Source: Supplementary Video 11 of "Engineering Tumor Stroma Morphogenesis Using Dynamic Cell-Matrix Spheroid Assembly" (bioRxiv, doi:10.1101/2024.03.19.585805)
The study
The authors culture mouse (MC38, CT26) and human (HT-29) colorectal cancer cell lines in ultra-low attachment wells, alone or with low concentrations of ECM material (decellularized pig small intestine submucosa, SIS; purified Type I Collagen; or Matrigel), and compare how the cells and matrix behave.

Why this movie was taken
It is one of a set of live recordings covering the cell lines and ECM conditions. Here, HT-29 cells with Type I Collagen, according to the file name; the paper matches the collagen dose to the soluble collagen content of its SIS material. About 2,500 cells per round-bottom well of a 96-well plate. Unlabelled, greyscale, apparently transmitted light; no fluorescent marker. Single panel, 10x objective, one well. Imaging began within 5 min of plating, with one image every 15 min, at 37°C and 5% CO2. The file name says day 0 to 3, but 192 frames at 15 min would be about 48 h, so the exact span is unsure. No clock or scale bar is visible in the first and last frames.

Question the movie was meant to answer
How do HT-29 cells arrange themselves over the first days of culture when Type I Collagen is added, and on what time course?

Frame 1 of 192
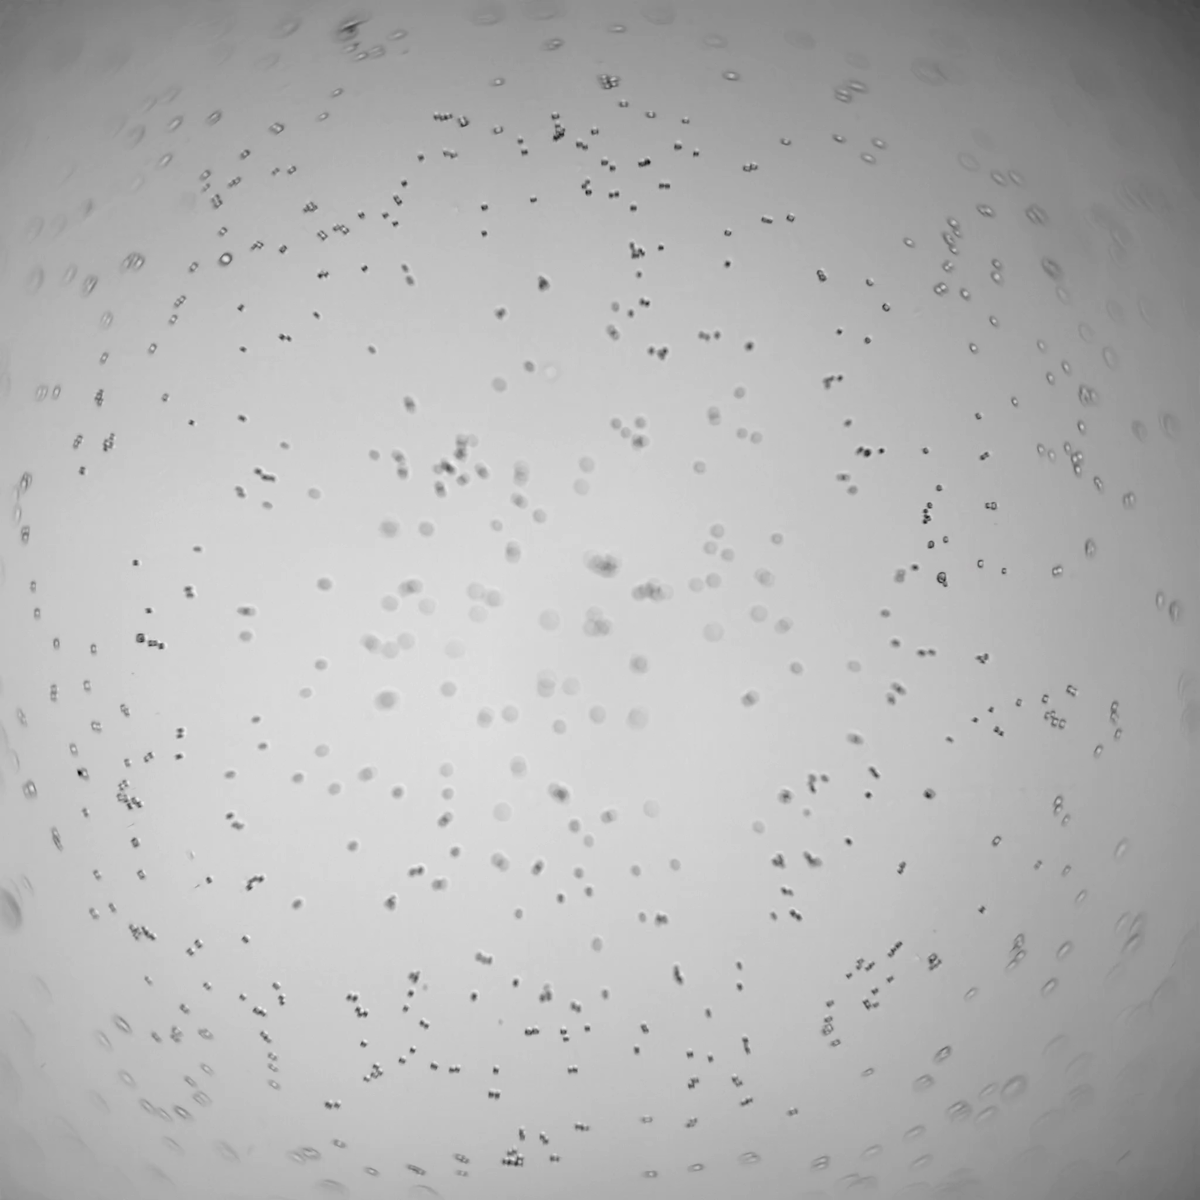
HT-29 cells are human colorectal carcinoma cells that still behave as epithelium, and here they have been stripped of their usual footing. The ultra-low-attachment surface gives their integrins almost nothing to grip, so they can hold on only to each other, mainly through E-cadherin in this line, or to the added Type I Collagen, which epithelial cells typically bind through integrins such as α2β1. Neutral collagen at 37°C generally assembles into fibrils over minutes to hours; such fibrils could bridge distant cells and transmit their actomyosin pull. The experiment asks whether collagen, helped by the sloping well floor, gathers these cells into one compact mass, and how fast.

Within minutes of plating, the population is still dispersed. Most cells are rounded singles, with scattered doublets, short chains and small clumps that probably reflect incomplete dissociation or chance contact during settling. None is visibly spread or protrusive, as expected for freshly detached cells. They lie across the whole bowl with no central pile; those at the centre look larger and paler only because the curved floor puts them out of focus. No collagen network is visible, but thin fibrils could easily escape detection in unlabelled transmitted light.

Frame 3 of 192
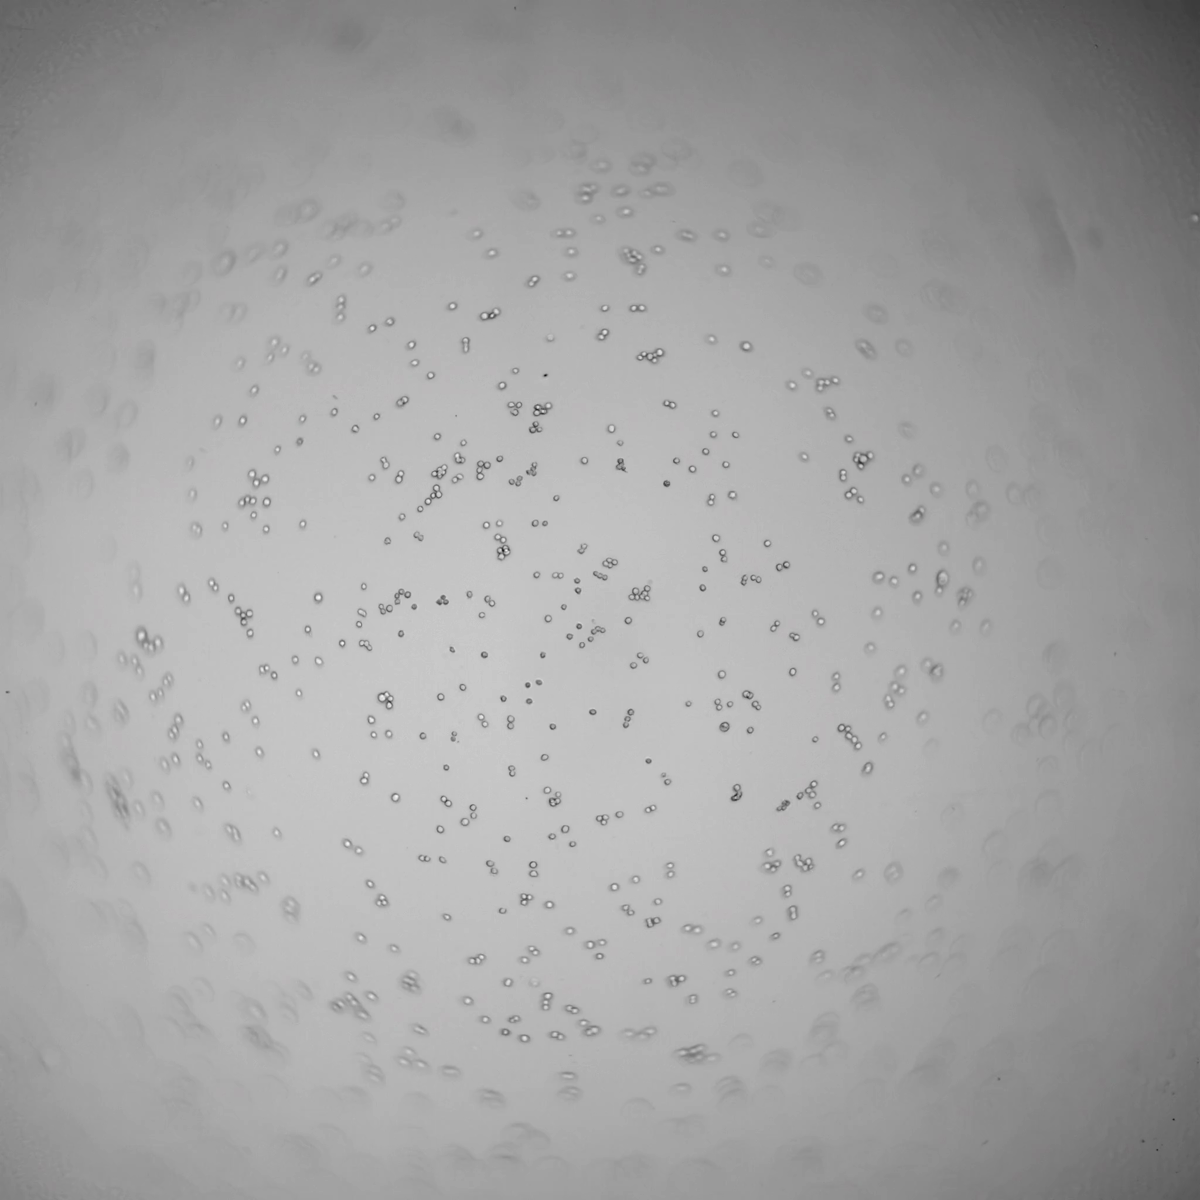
The cells are mostly still settling, and once landed they stay where they are: over about half an hour more of them drop out of suspension onto the bowl, while recognisable clumps and singles keep nearly the same positions. The central region now holds roughly twice as many cells, with no net inward drift. That argues against migration, wholesale rolling downslope or collagen-driven contraction as the main cause, and central cells were already detectable before, so focus alone probably does not explain the gain. Staying put is itself informative: in this study's collagen-free HT-29 well, cells collect into a packed central sheet within the same half hour. Collagen is therefore probably already holding cells on the slope, although no fibre is visible and one well of each kind cannot prove it.

More doublets, chains and small groups now lie among the singles, probably through chance landings that put E-cadherin-bearing surfaces in contact. The cells remain round, with individual outlines distinct even in clumps, so junctions, if forming, have not yet compacted them.

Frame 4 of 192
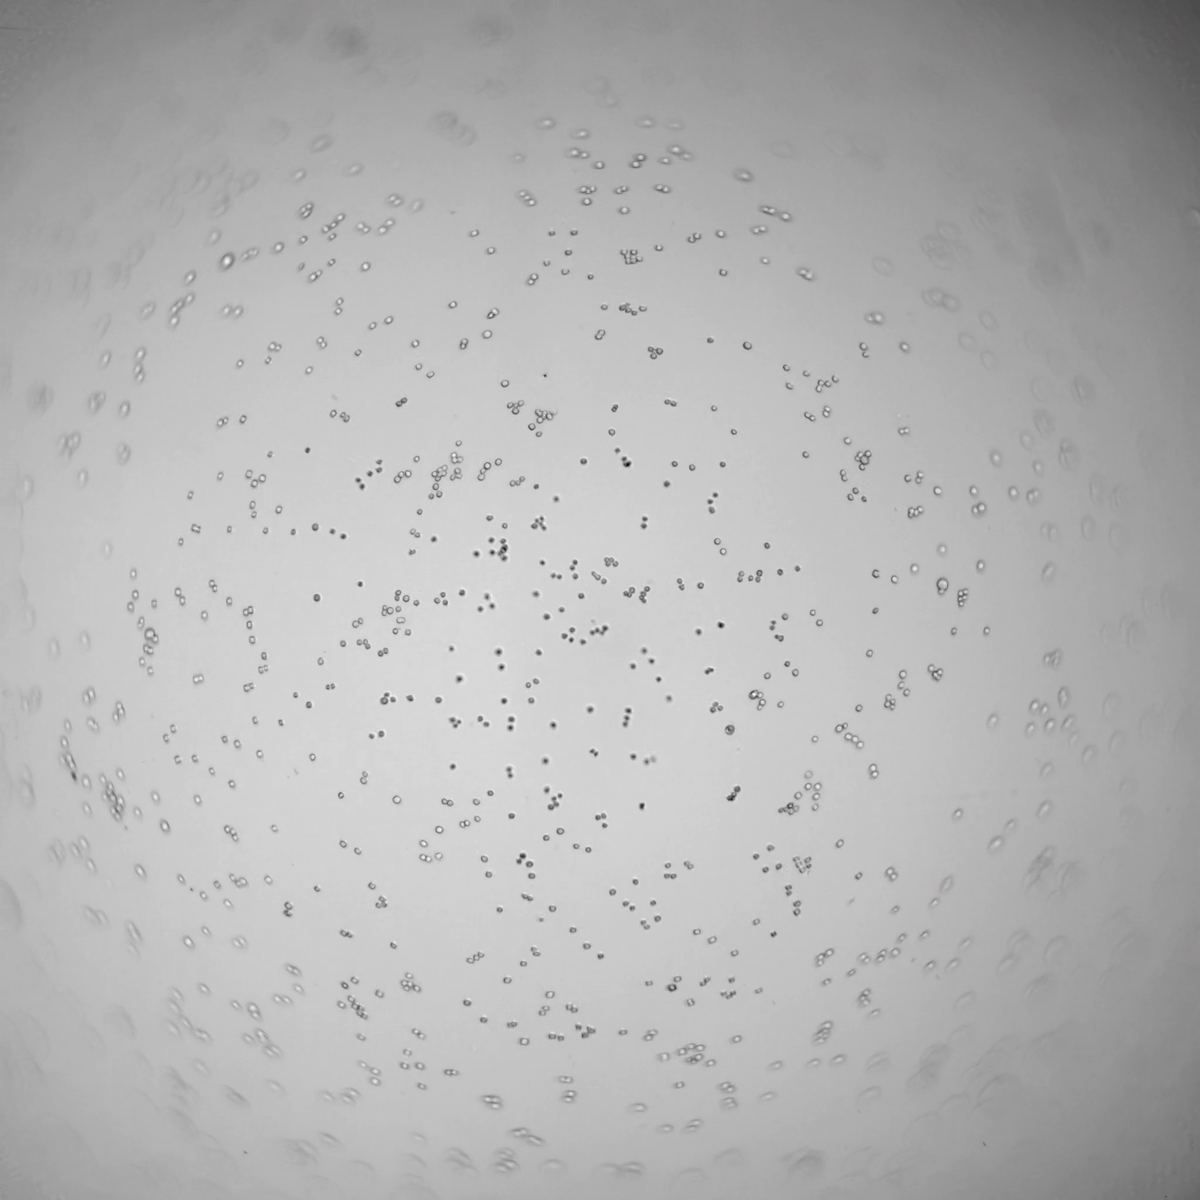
The HT-29 population remains in its loose, pre-aggregation phase: over these 15 minutes the cells have neither gathered toward the well's centre nor compacted. Many recognisable groups and singles stay nearly where they were, while some neighbours shift by about a cell width or so. Some loose groups have spaced out slightly and a few short rows have gained members. Such small, uncoordinated shifts fit late settling, rolling or fluid drift better than directed migration or a contracting collagen network, which should draw neighbours inward together.

The cells stay round and separately outlined even where they touch, so any E-cadherin contacts are probably still too weak to flatten cells against one another. The focal plane has moved up the bowl, so the darker central cells are not evidence of death, and the sharper wall cells are not evidence of new recruitment. Collagen may be assembling, but it has produced no visible fibres or collective pull.

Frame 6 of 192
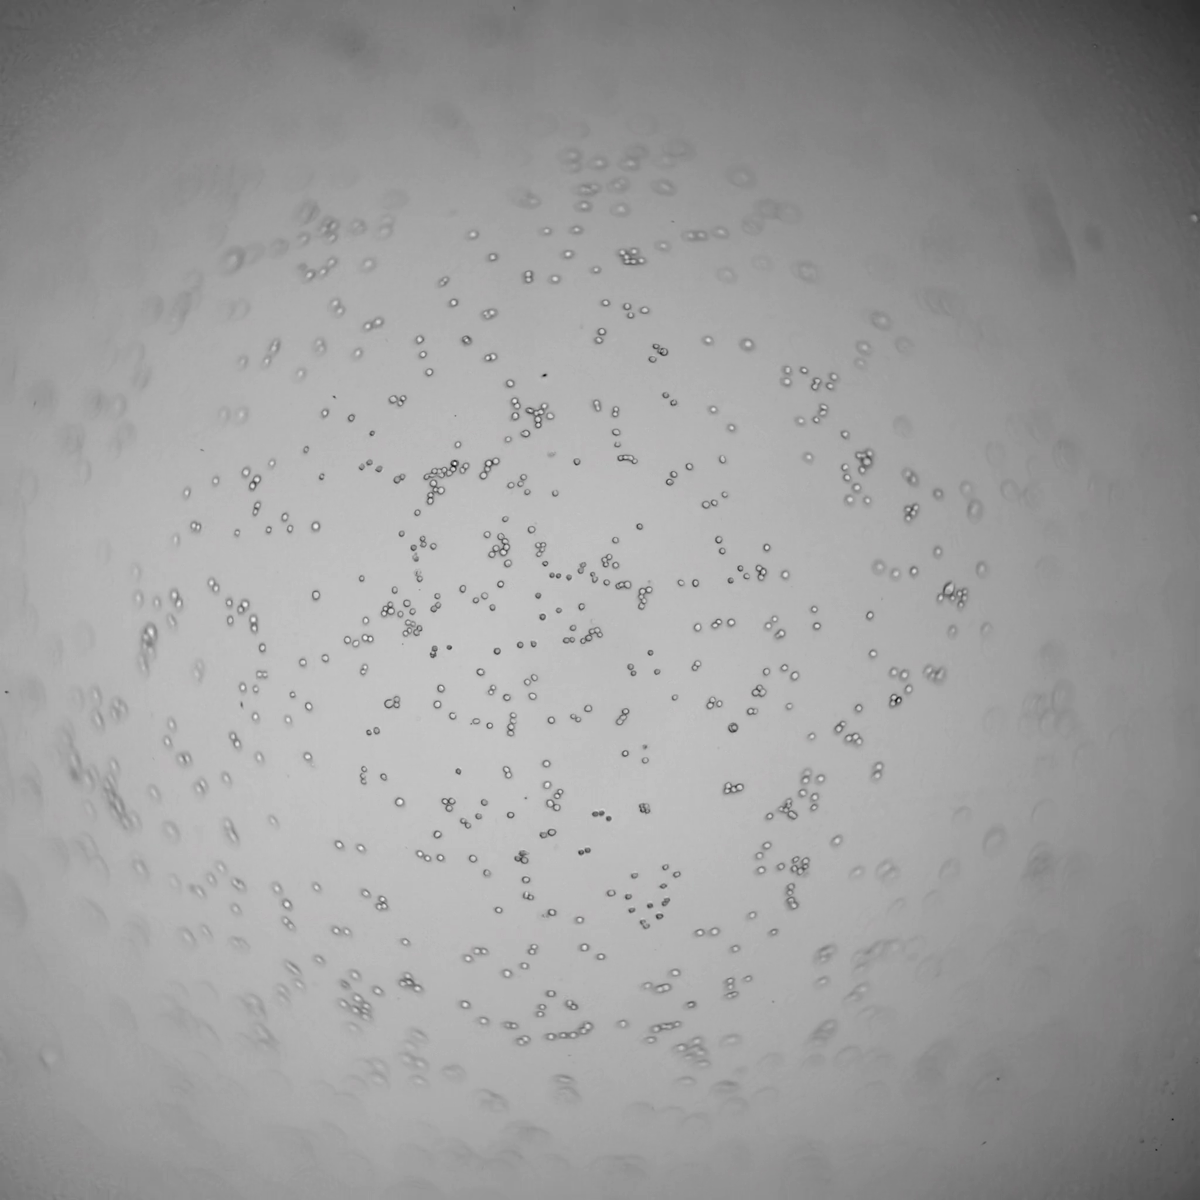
The HT-29 cells are beginning to associate locally, about 75 minutes into imaging, but they are not yet gathering as one population. In a loose group above and to one side of the bowl's centre, cells close up over two successive intervals into a denser, branching chain, and a nearby cluster also gains members. Encounters between near neighbours, perhaps held by early E-cadherin contacts, could explain this; fine collagen strands linking cells are another possibility, but none is visible.

The change is patchy. A group of about a dozen cells farther down the bowl stays open, one small clump has spread into a short row, and many singles hold their places. With no shared inward movement, a contracting collagen network or bulk sliding downslope still looks unlikely. Even in the chains, cells remain round and separately outlined, so they are touching without compacting. The formerly dark central cells look bright and intact in this lower focal plane, supporting the earlier view that they were not dying.

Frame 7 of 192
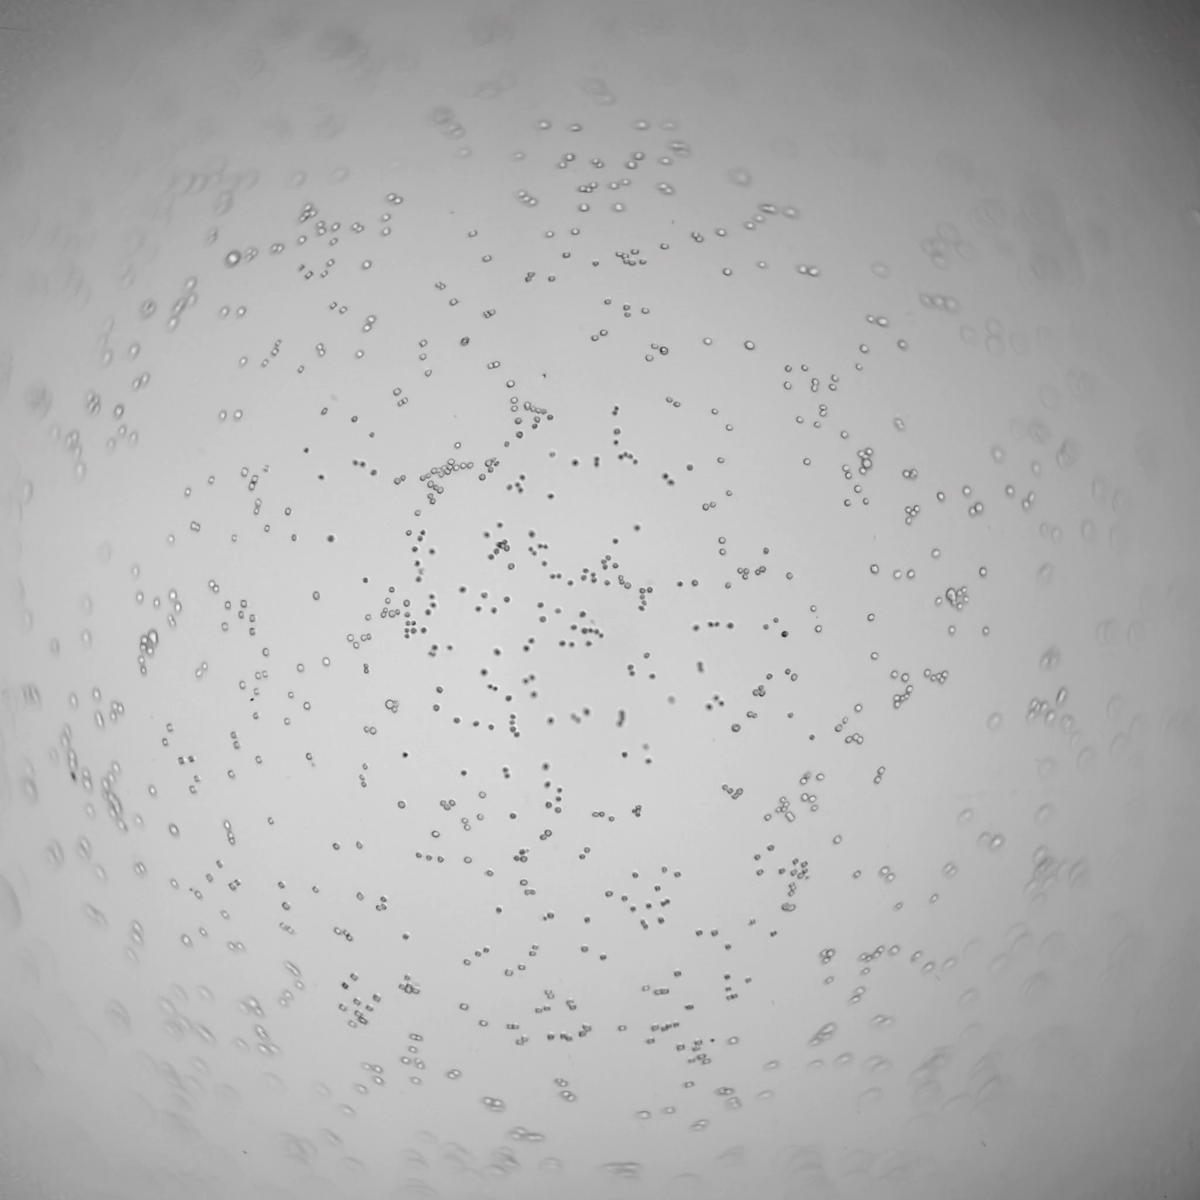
The HT-29 cells are still making loose, reversible contacts about 90 minutes into imaging, with little net aggregation over this interval. The branching chain above the bowl's centre keeps its overall shape, but its cells now lie more nearly in single file. The neighbouring cluster that had gained members has opened into a looser string, and a compact clump higher on the wall has also spread apart. The earlier note's local closing-up was therefore not a lasting start to aggregation there. Cells stacked on one another may be slipping down onto the bowl, or faint drift may be separating partners whose E-cadherin contacts are not yet reinforced by actin.

Most other groups hold their places, including the open group lower in the bowl, so no collagen-transmitted inward pull is evident. Central cells remain discrete and round; their darkening follows the raised focal plane and does not by itself indicate death.

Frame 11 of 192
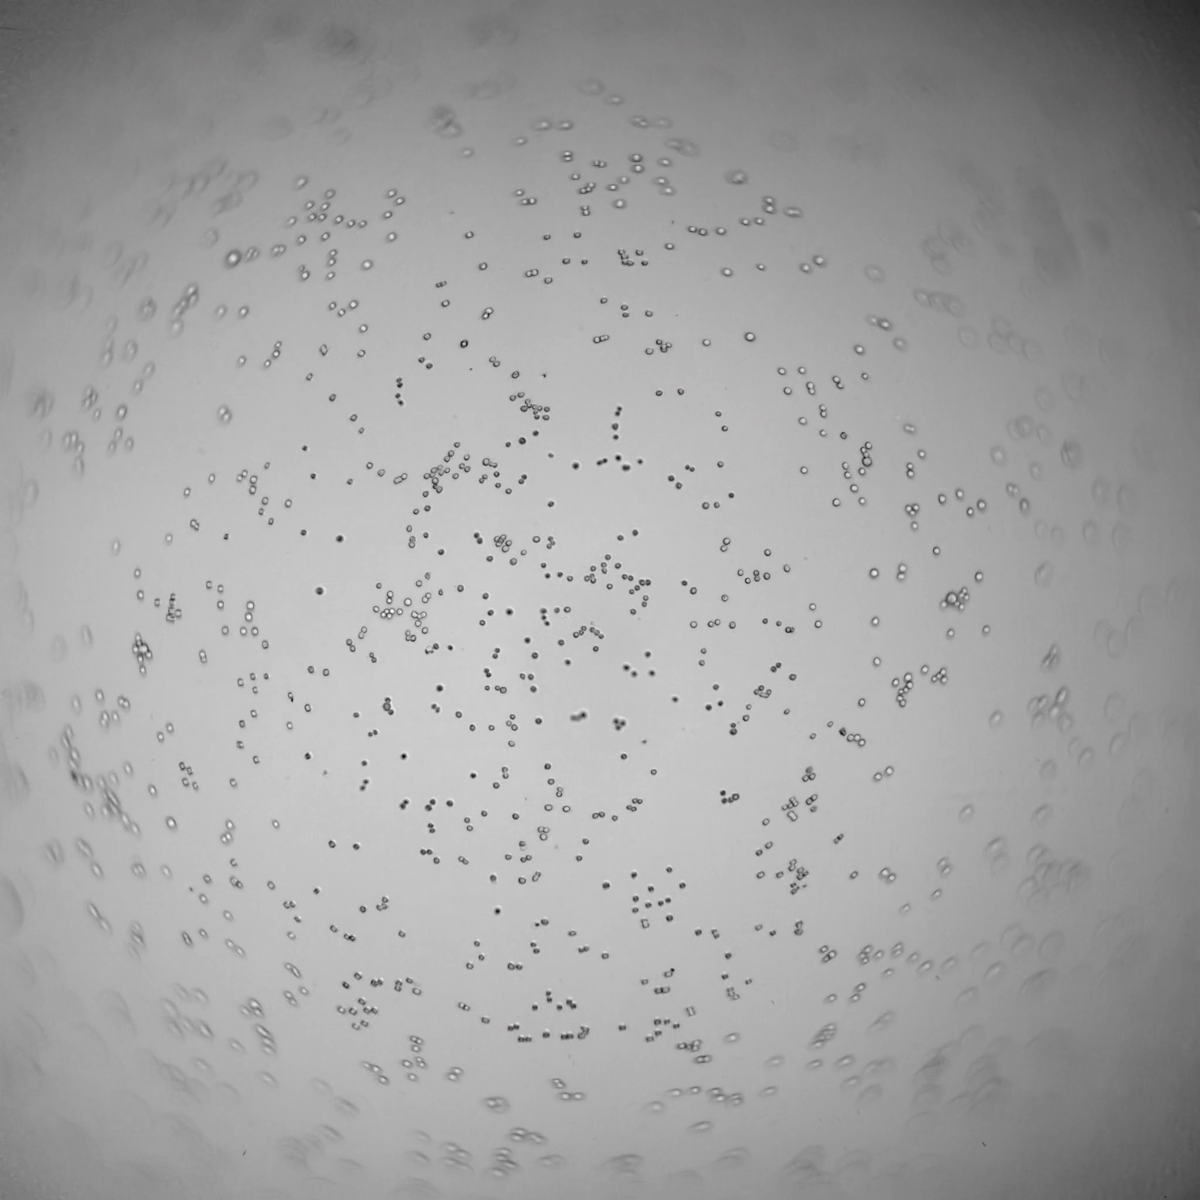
The HT-29 cells remain in a loose pre-aggregation phase two and a half hours into imaging, rearranging locally without drawing together as a population. The branching chain above the bowl's centre has changed from near single file into a broader, bunched group, and a neighbouring group gathers into an open cluster of about a dozen cells. Elsewhere, a clump higher on the wall has spread apart, while the open group lower in the bowl stays open. Mixed outcomes like these favour chance contact and slipping, with E-cadherin adhesion probably still weak; cells remain round and separately outlined.

Some neighbours now differ in sharpness and contrast at similar distances from the bowl's centre, so they probably lie at different heights. They may be stacked or still landing, and a few blurred central cells do become sharper; a soft, invisible collagen gel holding some of them up is another possibility. Without shared inward movement, collagen contraction remains unsupported.

